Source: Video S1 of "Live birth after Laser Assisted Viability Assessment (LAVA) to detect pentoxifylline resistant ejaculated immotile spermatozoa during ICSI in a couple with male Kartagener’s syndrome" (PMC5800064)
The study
The authors report the fertility treatment by intracytoplasmic sperm injection (ICSI) of a couple in which the man has Kartagener's syndrome, an inherited disorder of cilia that can also affect the sperm tail. Before injection, his ejaculated sperm were examined under the microscope to help choose cells for use.

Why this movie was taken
It documents the application of pentoxifylline, a drug used to stimulate sperm movement. Semen was centrifuged, washed twice and placed in two large pools of MOPS-buffered medium under mineral oil in an ICSI dish. Pentoxifylline was added to one pool at a final concentration of 1 mg/mL, and that pool was screened after 15 min of incubation. The caption says sperm are shown before and after application; where the switch falls in the file is not stated. The text describes viewing on an inverted microscope at 400x; no fluorescent marker is described, and the blue-violet tint is not explained. The frame interval, playback speed and scale are not given.

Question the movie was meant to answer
Do the spermatozoa show any movement of their own before and after pentoxifylline, and does it differ between the two?

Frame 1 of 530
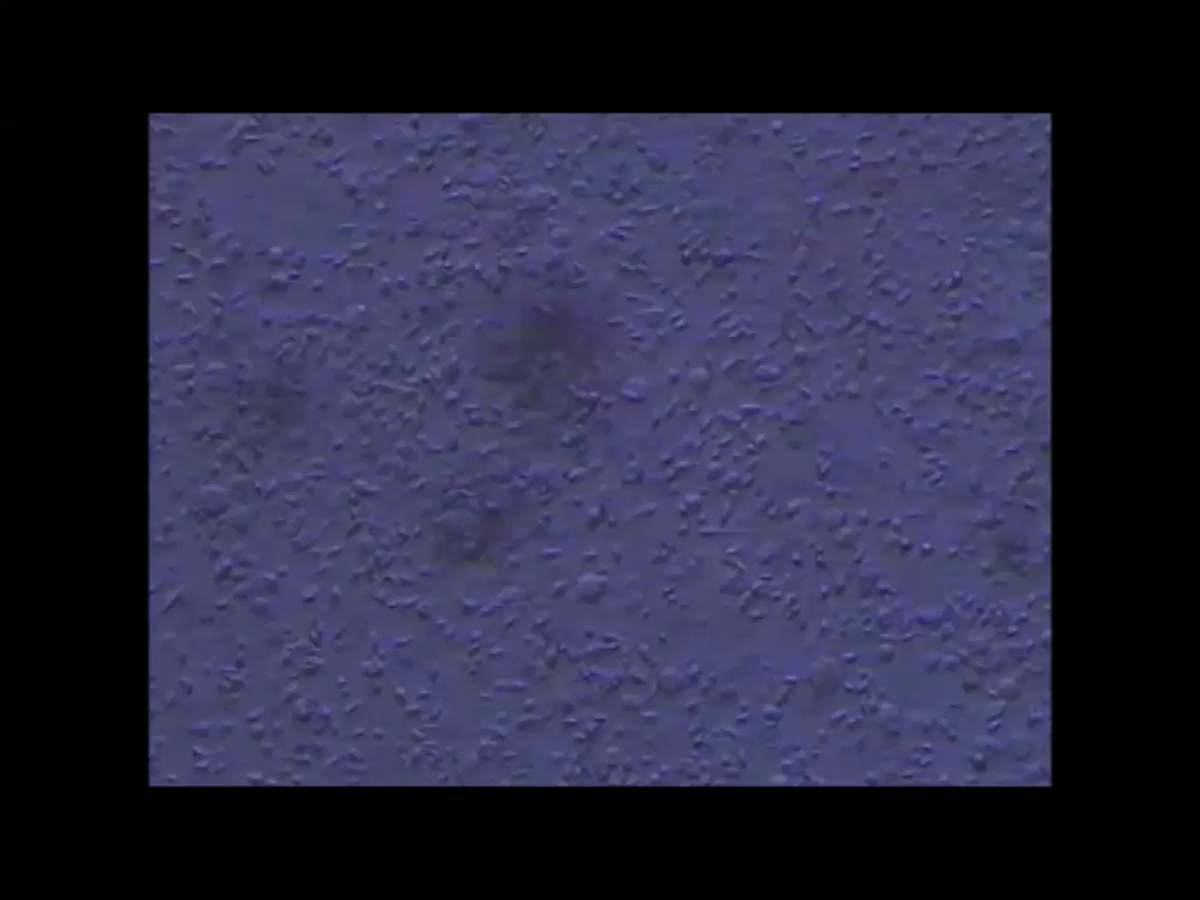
These are washed human spermatozoa from a man with Kartagener's syndrome, lying densely in a pool of buffered medium. Each sperm has a compact head carrying the DNA, a midpiece packed with mitochondria, and a long tail built around the axoneme, a ring of nine microtubule doublets around a central pair. Normally, dynein arms burn ATP to slide neighbouring doublets, and the axoneme's linkages turn that sliding into a travelling bend. In Kartagener's syndrome, inherited defects, often in the dynein arms, can disable this motor in cilia and sperm tails alike; this patient's lesion is not given here.

Pentoxifylline tests where the block lies. It inhibits phosphodiesterases, so cAMP rises and protein kinase A phosphorylates tail proteins, which can rouse sperm that are merely quiet. It cannot replace missing motor parts, so failure to respond would fit a structural fault, though dead sperm would also stay still.

The sample is plainly rich in sperm: small oval heads, shown in relief by the optics, lie singly and in loose clusters, pointing in many directions. Most tails are too thin to resolve. Larger, rounder bodies are scattered widely among them, probably leukocytes or immature germ cells. This is presumably the untreated pool, and one frame cannot show whether any tail beats.

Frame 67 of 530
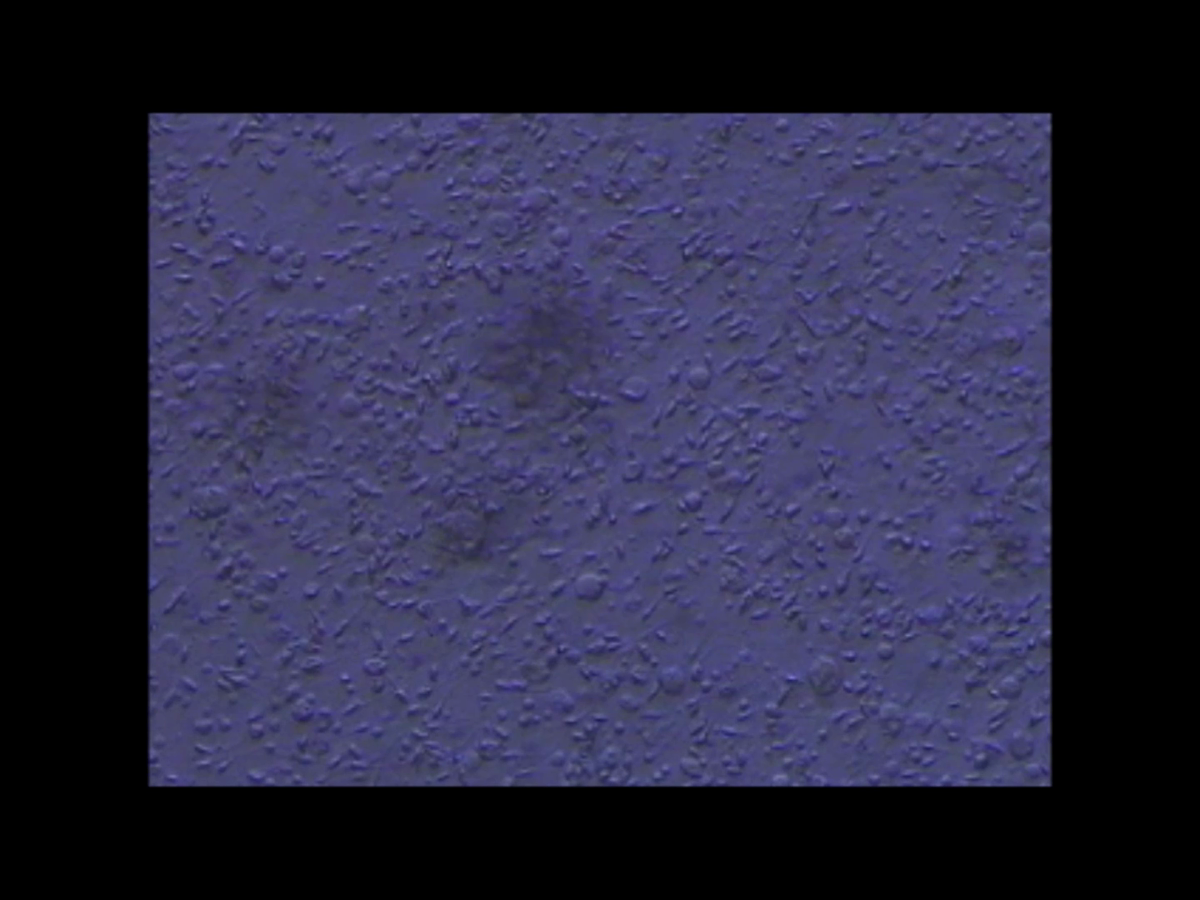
The sperm make no progress under their own power over this interval, but they are not perfectly still: they creep slowly with the fluid. Most heads shift by only a small fraction of a head length, and those that shift most tend to go the same way whatever direction their heads point. A swimmer would follow its own heading and leave its neighbours, and a stuck sperm with a beating tail would usually rock its head; neither shows here. Single heads, clusters and a small V-shaped group of cells keep their arrangement and angles. The creep is uneven from place to place, as if most cells have settled on or near the dish floor and the liquid above still moves a little. Very weak tail twitches could still escape notice, because most tails remain unresolved.

This fits axonemes that cannot bend, but quiet or dead sperm would look the same. The sharper outlines come from the video clearing, not from the cells.

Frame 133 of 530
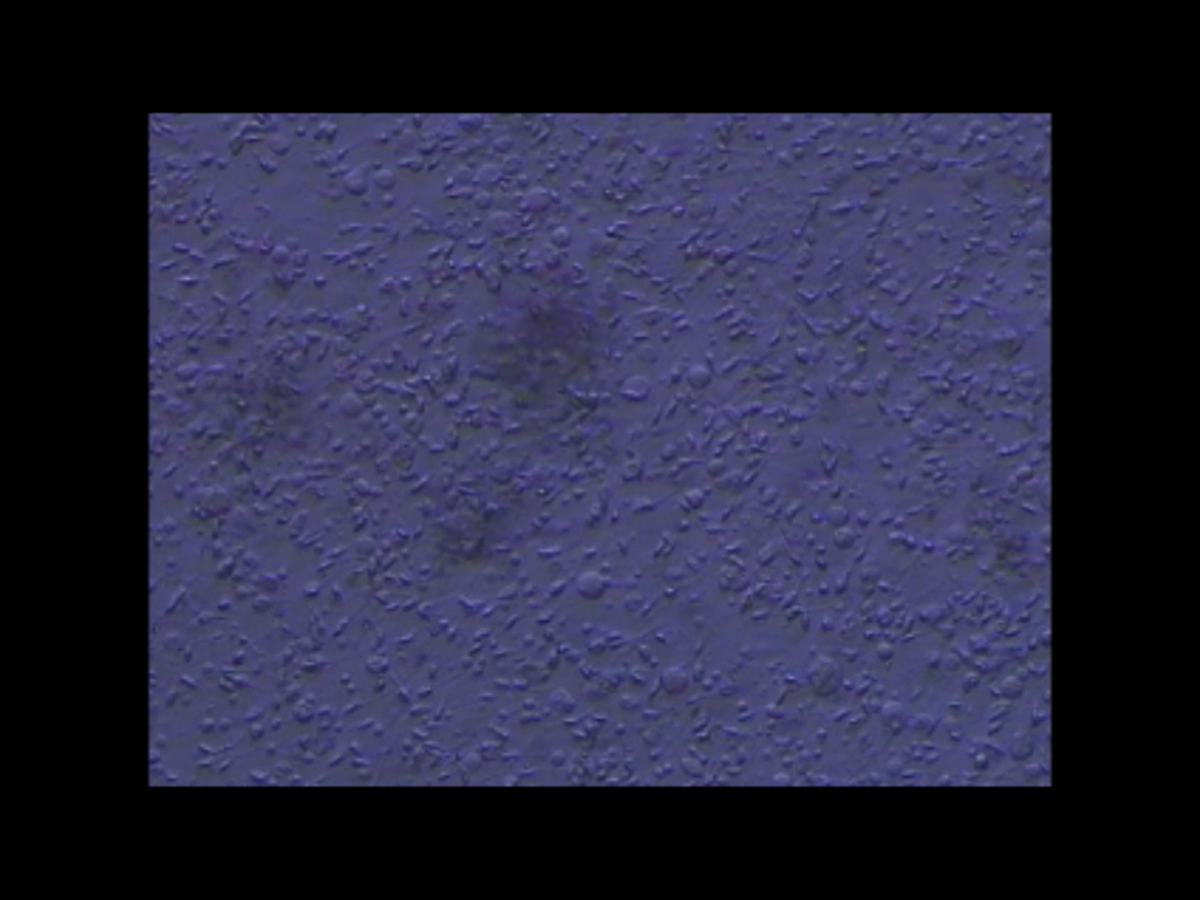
The sperm still show no movement of their own, and the population as a whole gives no sign of a motile minority. Heads keep their angles beside the same neighbours while most creep by about a tenth of a head length, the fastest by nearly half, largely in one shared direction; the V-shaped group is carried along intact. No head can be seen rocking, and no sperm can be followed swimming across the gaps between cells. In a dense sample even a few working tails would probably show as swimmers or as heads nudging the cells around them, so the loss of movement looks shared by nearly all the sperm in view. That is what an inherited defect, built into every axoneme as the tail was assembled, would produce, although widespread cell death or low cAMP could look alike.

Because pentoxifylline went into a separate pool, the treated sperm should appear as a new arrangement of cells. This arrangement is continuous with the earlier one, so these are probably still the untreated cells, and their stillness says nothing yet about the drug. Faint tail twitching remains unexcluded.

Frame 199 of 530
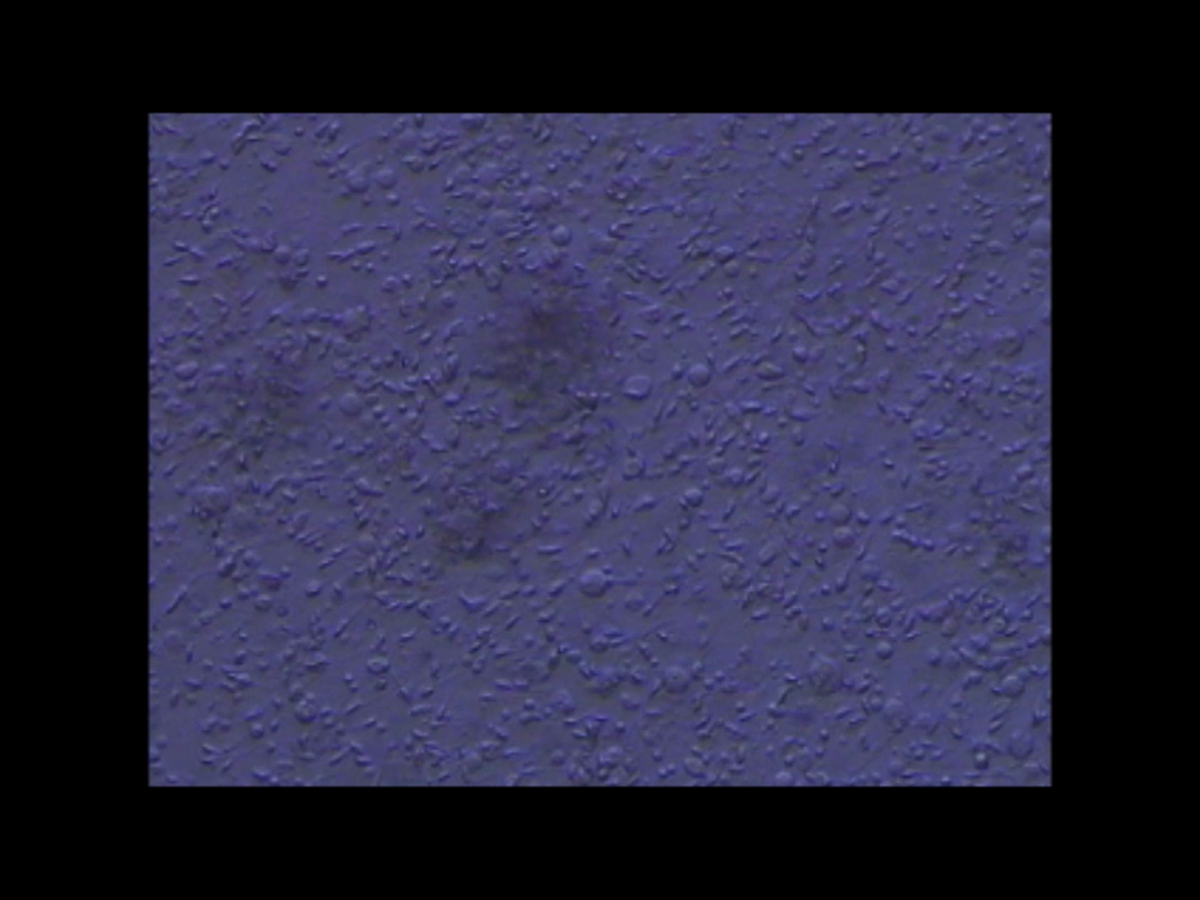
The sperm still generate no visible movement of their own. Their slow creep continues in the same direction, by about a tenth of a head length for most and about a third for the fastest. No cell crosses the open gaps or turns steadily against its neighbours. The round cells, which have no tail to drive them, make a useful passive control: they shift about as far as the sperm and in the same direction, so the creep needs no tail beat to explain it. The V-shaped group moves with its surroundings, by roughly half a head length in all since the view cleared, and its outline softens, more likely from a change in focus or image clarity than from beating.

The arrangement is continuous with the earlier one, so this is probably still the untreated pool. Longer observation makes a brief pause between swimming bouts less likely. It cannot separate a faulty axoneme from low cAMP signalling, lack of ATP or cell death, and most tails remain too faint to exclude weak twitching.

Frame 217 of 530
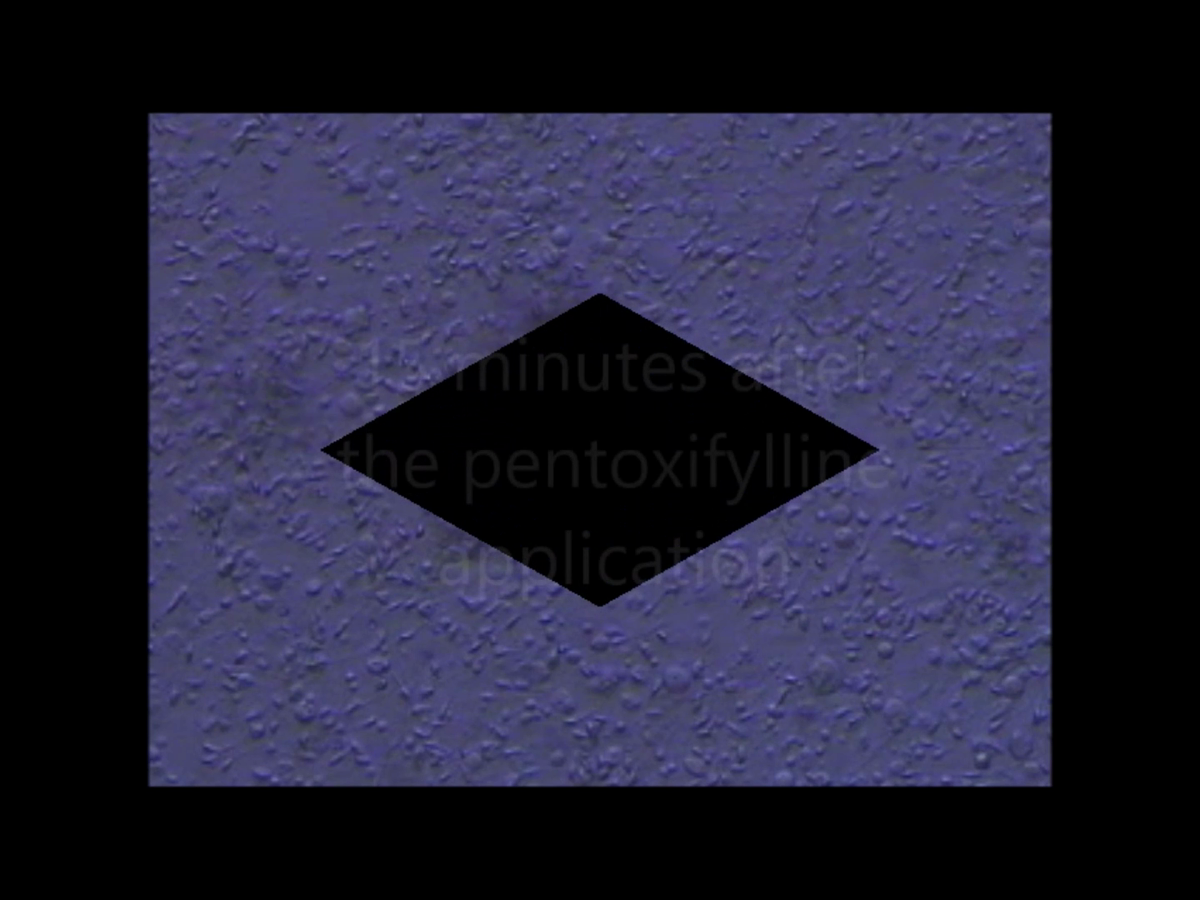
The untreated sperm stay still to the end of their recording: heads and round cells outside the spreading title keep their places, and no swimmer emerges. The title, "15 minutes after the pentoxifylline application", confirms that the cells seen so far are the baseline without drug. That baseline is no detectable swimming or head rocking, with weak tail twitches still not excluded.

The cells that follow should have had 15 minutes in the drug. Pentoxifylline is small and enters cells readily, and in other men's sperm it can raise motility within minutes, so this should be long enough for cAMP to rise and protein kinase A to act on tail proteins, provided the cells are alive and still have ATP. Beating tails would then point to an axoneme that works but was under-stimulated; continued stillness would favour a fault in the motor itself, or dead cells. No treated sperm are visible yet, so the drug's effect remains untested here.

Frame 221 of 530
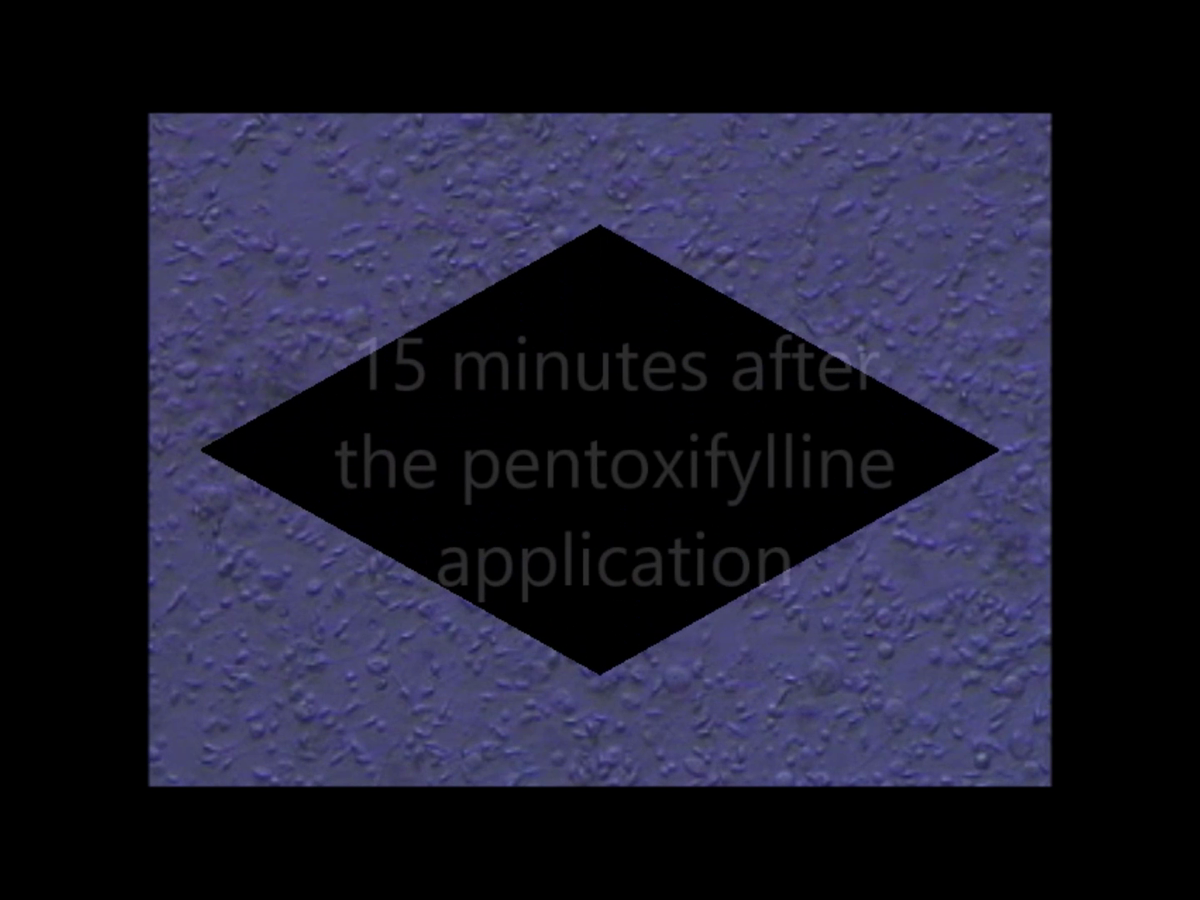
The untreated sperm show no change: the heads and round cells still in view around the widening title keep their positions and angles beside the same neighbours. The interval is only a few frames, too short to add much to the baseline, and a slow or occasional tail twitch would not show in it.

The title marks a jump in the experiment, so the 15 minutes in which the drug would enter the cells and cAMP would build up are not filmed here. The treated sperm were also kept in a separate pool, so the comparison will be between two samples of the same ejaculate rather than the same cells followed through treatment. A response would therefore have to appear as beating or swimming among the new cells; a different arrangement of heads would mean nothing by itself.

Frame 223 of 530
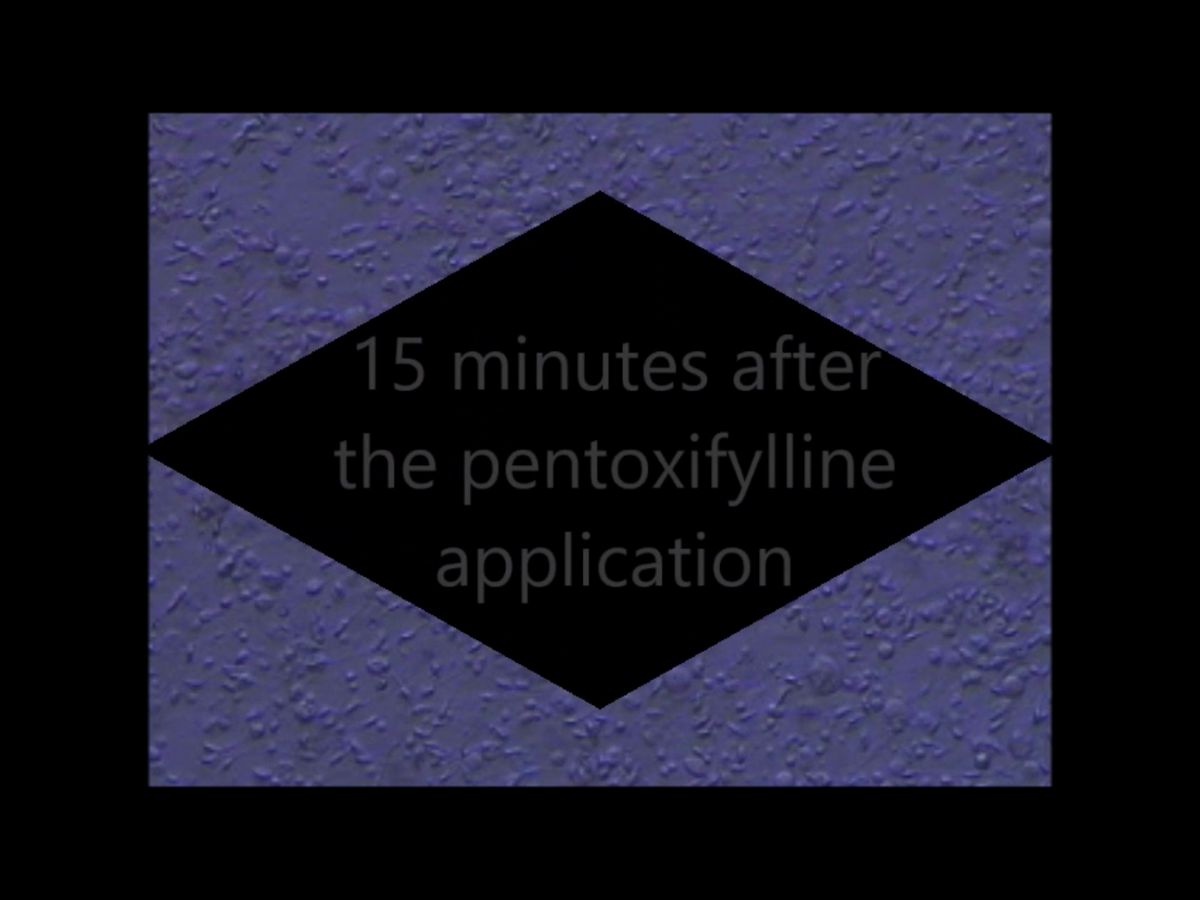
The untreated sperm did not visibly change: the heads and round cells not yet covered by the advancing title hold the same places and angles beside their neighbours. These are still the baseline cells, so nothing here bears on pentoxifylline.

Only two frames have passed, and the real time between them is not given. In fertile men a tail typically beats many times a second, so even a short interval can catch a head swinging from side to side, but a swimmer would barely have moved on. The stillness therefore agrees with the longer baseline without strengthening it much, and it still cannot separate axonemes that cannot bend from tails that are unstimulated, short of ATP or dead.

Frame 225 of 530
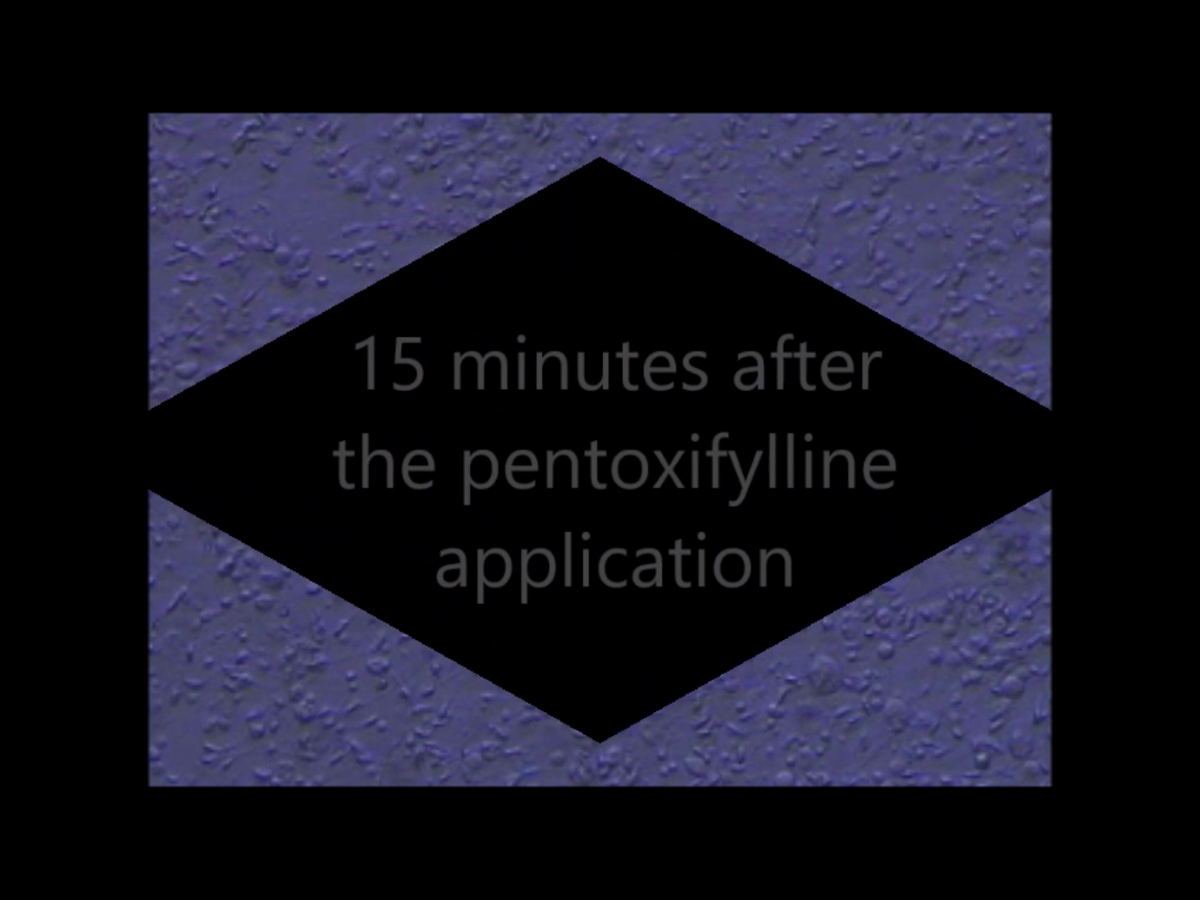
The untreated sperm again show no visible change: heads and round cells still uncovered by the growing title keep their places and angles beside the same neighbours, with no head swinging. These are still the baseline cells and the drug's effect remains untested.

The recording appears to run on beside the title rather than being held as a still, since the uncovered part of the pool keeps changing in fine detail at its earlier rate. The lack of swinging heads is therefore a real, though very short, further sample of the baseline. The case for immotile sperm still rests mainly on the longer recording before it, where heads moved only with the slow creep of the pool.

